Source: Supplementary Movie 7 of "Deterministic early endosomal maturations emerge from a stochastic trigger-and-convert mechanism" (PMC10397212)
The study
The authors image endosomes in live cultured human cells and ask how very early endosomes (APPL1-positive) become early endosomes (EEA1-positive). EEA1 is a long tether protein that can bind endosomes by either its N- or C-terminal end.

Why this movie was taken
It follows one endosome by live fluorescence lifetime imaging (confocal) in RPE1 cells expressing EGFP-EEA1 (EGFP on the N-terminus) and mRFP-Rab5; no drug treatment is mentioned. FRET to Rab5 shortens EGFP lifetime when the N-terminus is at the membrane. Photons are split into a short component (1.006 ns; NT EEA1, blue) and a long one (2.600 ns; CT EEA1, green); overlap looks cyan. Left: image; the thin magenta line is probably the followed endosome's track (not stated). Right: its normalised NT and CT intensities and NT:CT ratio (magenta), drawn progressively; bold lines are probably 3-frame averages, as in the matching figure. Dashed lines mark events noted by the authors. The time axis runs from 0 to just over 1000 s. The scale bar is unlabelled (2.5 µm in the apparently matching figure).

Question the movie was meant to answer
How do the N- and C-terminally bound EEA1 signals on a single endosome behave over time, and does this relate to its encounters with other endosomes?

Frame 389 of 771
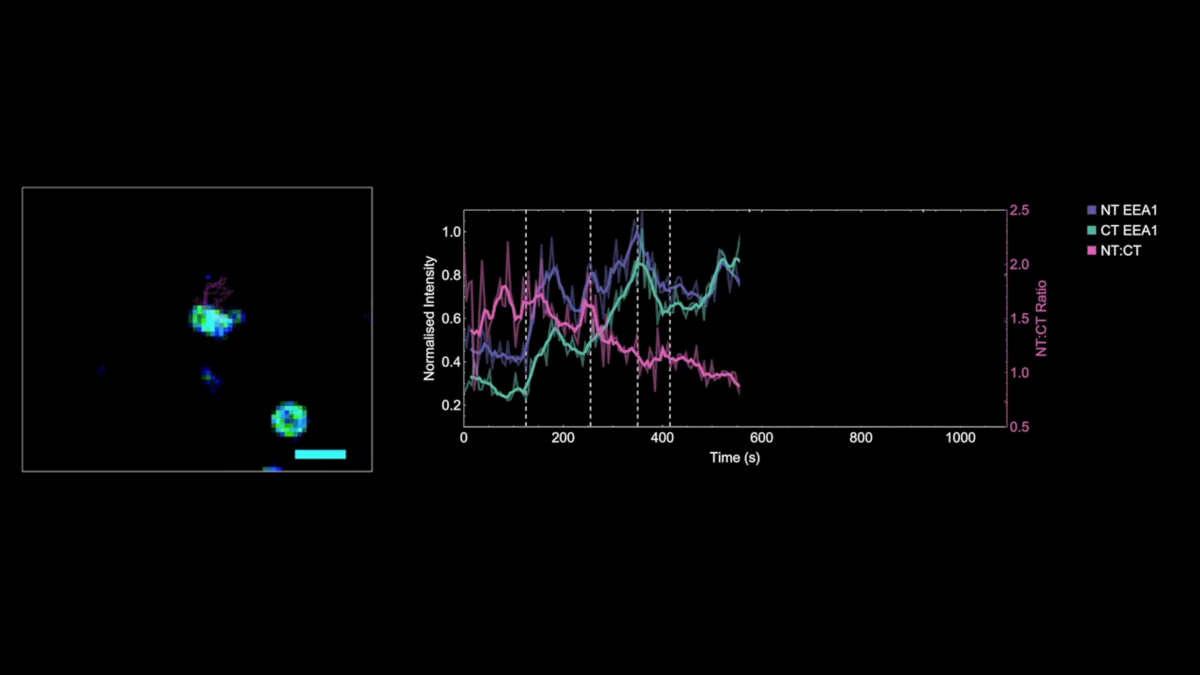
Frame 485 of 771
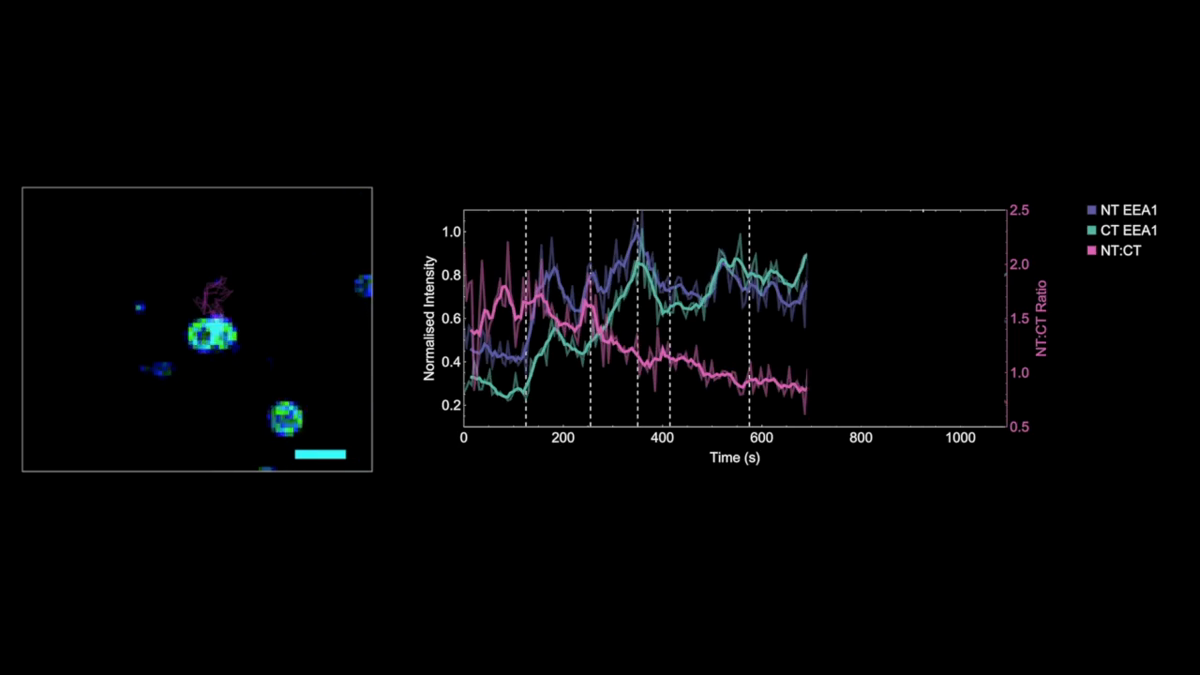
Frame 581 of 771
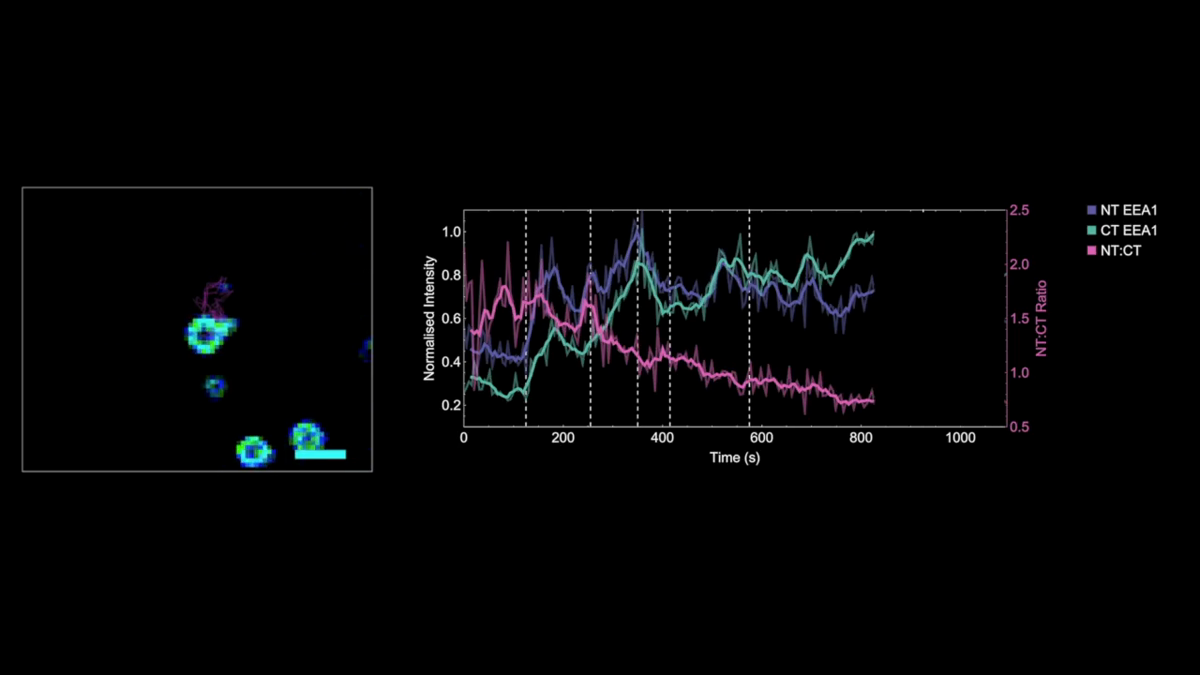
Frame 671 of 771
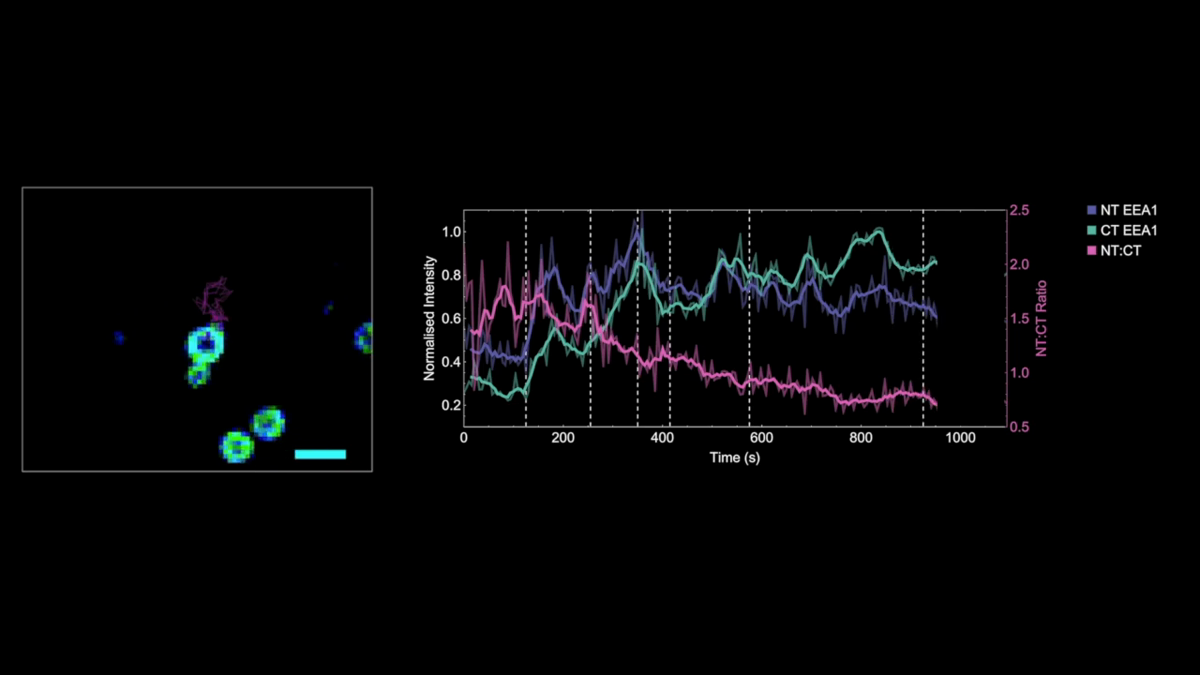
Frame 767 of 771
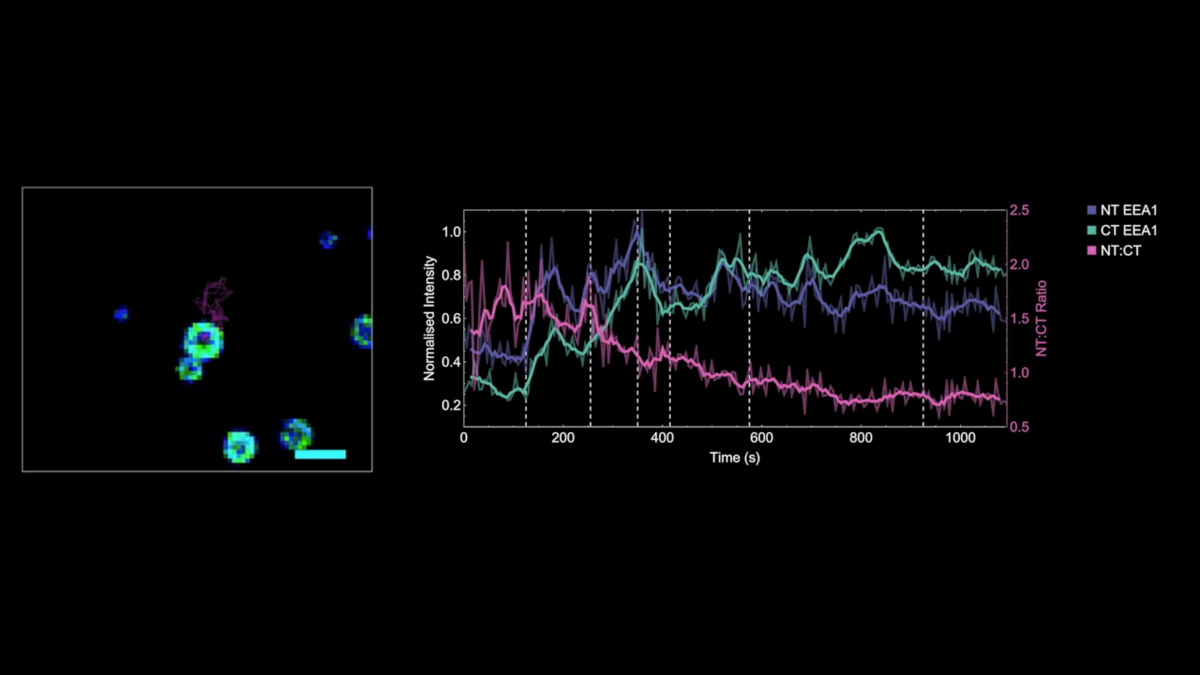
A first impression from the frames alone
A partner endosome gains C-terminally bound EEA1 during repeated contact, without visible fusion. Seen: the partner is dim and mostly NT while approaching (frame 613), still dim below the rim (635), clearly richer in CT once docked (657, 671, 701), and still a distinct body at the end (745, 767). Earlier notes record CT about threefold higher, including in brief detached moments. Inference: contact may convert a small endosome by lipid or EEA1 transfer, or by locally raised PI3P, without membrane merger. That would make conversion contagious through tethering rather than dependent on fusion. Coincidental self-maturation, a focus change and blurred rim light remain alternatives.

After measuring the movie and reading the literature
Docked small endosome's maturation had already begun
In one followed case, a small endosome resting against a large one without visibly merging gained the C-terminal EEA1 signal, but the gain began before first contact, and whether contact then sped it up cannot be settled from one movie.

Whether contact causes the change is untested: there is one partner endosome, one movie, no z-stack, no content-mixing or PI3P marker, and no usable repeat in three other movies.

Endosomes here first carry EEA1 bound by its N-terminus (NT), later by its C-terminus (CT). The first reader saw a small endosome, 'f' in the paper's figure, dock on the followed ring, gain CT and stay separate. I tracked it through 57 distinct images.

The observation holds. In the half of 'f' facing away from the ring, CT rises from about 5 display units to 14.5 around first contacts and 35 at the end; NT:CT falls from about 2.2 to 0.93. Light from the ring is under 1 unit at the mirror position. Between gap images at 639-645 (two) and 741-759 (one clean, one partial) CT about doubles, and 'f' is distinct to the last frame.

The cause is open. CT, NT and visible area were already rising before first touch (Spearman 0.61, 0.71, 0.81), also after dropping the less secure early track, though NT:CT itself had not yet fallen significantly. On a log scale CT needs no break at contact. Raw and noise-weighted fits, however, prefer an acceleration at first touch or a step at docking over a plain exponential, with no matching NT change. Extrapolating the earlier trend cannot decide, since its range is 13-67 against 34 observed. A right-edge endosome touching nothing visible moves from NT:CT 2.76 to 1.21 near the same time, but it leaves view beforehand and is clipped, so it is one weak control. Rising into focus could also contribute: 'f' grows in visible area, and dim objects look NT-rich in this display. I favour maturation already under way at about even odds, with a contact effect at one in four.

The source paper's model is itself contact-triggered conversion, including kiss-and-run and EEA1 transfer. What would be new is only the later CT step on an NT-positive partner. The paper traces the big endosome and marks this contact as fusion vi at 925 s; Fig. 3d shows 'f' gone at 930 s. The movie and Supplementary Fig. 12 show it docked and separate then, and the supplement shows it absent at 1160 s. That mismatch is the firmest by-product: the marked fusion is followed by about 160 s of visible docking. Supplementary Fig. 12a shows FRET pixels on 'f' at 900 s and none at 925 s, but none at 575 s either.

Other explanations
1. Contact quickens conversion by EEA1 or lipid transfer or local PI3P (about 25%). For: CT acceleration at first touch and CT-specific density gain near docking; phasor FRET pixels on the partner at 900 s, none at 925 or 930 s. Against: earlier onset, log fit needs no break, edge endosome, n=1, phasor already non-FRET at 575 s.
2. Focus: the partner rises into the confocal section (about 20%). For: area 257 -> 588 px, ring becomes resolved, edge object shifts near the same time, dim objects look NT-rich. Against: the followed ring's CT does not rise at 655 (223 -> 194) and NT does not rise in proportion to CT. Untestable without z.
3. Narrow pore or hemifusion with mixing (about 5%). For: the authors mark fusion at 925 s. Against: separate body, and gaps again at 741 and 759.
4. Rim blur or saturation (<3%): mirror control.

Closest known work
PMC10397212 (source, opened): nearest. Collisions and kiss-and-run precede conversion; a transferred EEA1 cluster is proposed; N-to-C conversion is concomitant with fusions and also occurs unaided. Left as new, if real: an already NT-positive partner gaining CT during docking without visible fusion.
PMC9359993 (opened, passages): FERARI-dependent kiss-and-run of Rab5 vesicles on SNX1 sorting endosomes, worms and mammalian cells. Same: docking without full fusion. Differs: cargo flow, not EEA1 orientation.
PMC7194439, PMC8186482 (search abstracts only): EEA1-vesicle fusion with EGF vesicles; late endocytic kiss-and-run and tethering.

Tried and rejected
Rim blur and saturation: rejected for the distal half. Repeated frames: collapsed to 128 images. Pure step at docking with no prior trend: rejected (log CT -73 to -78 against -118 for a line). My own first argument, that the pre-contact trend predicts the final CT, was too strong: its 95% range is 13.4-67.4. Clipping does not explain the edge endosome (ratio v area rho -0.08, p=0.58). Whole-body CT per area jump at 654 includes the contact zone and is not relied on. Bottom rings as control: CT density 103-128 then 99, partly cropped, weak. Plot-edge time reading failed, so times come from dashed lines and frame count. First splitting script ran out of memory.

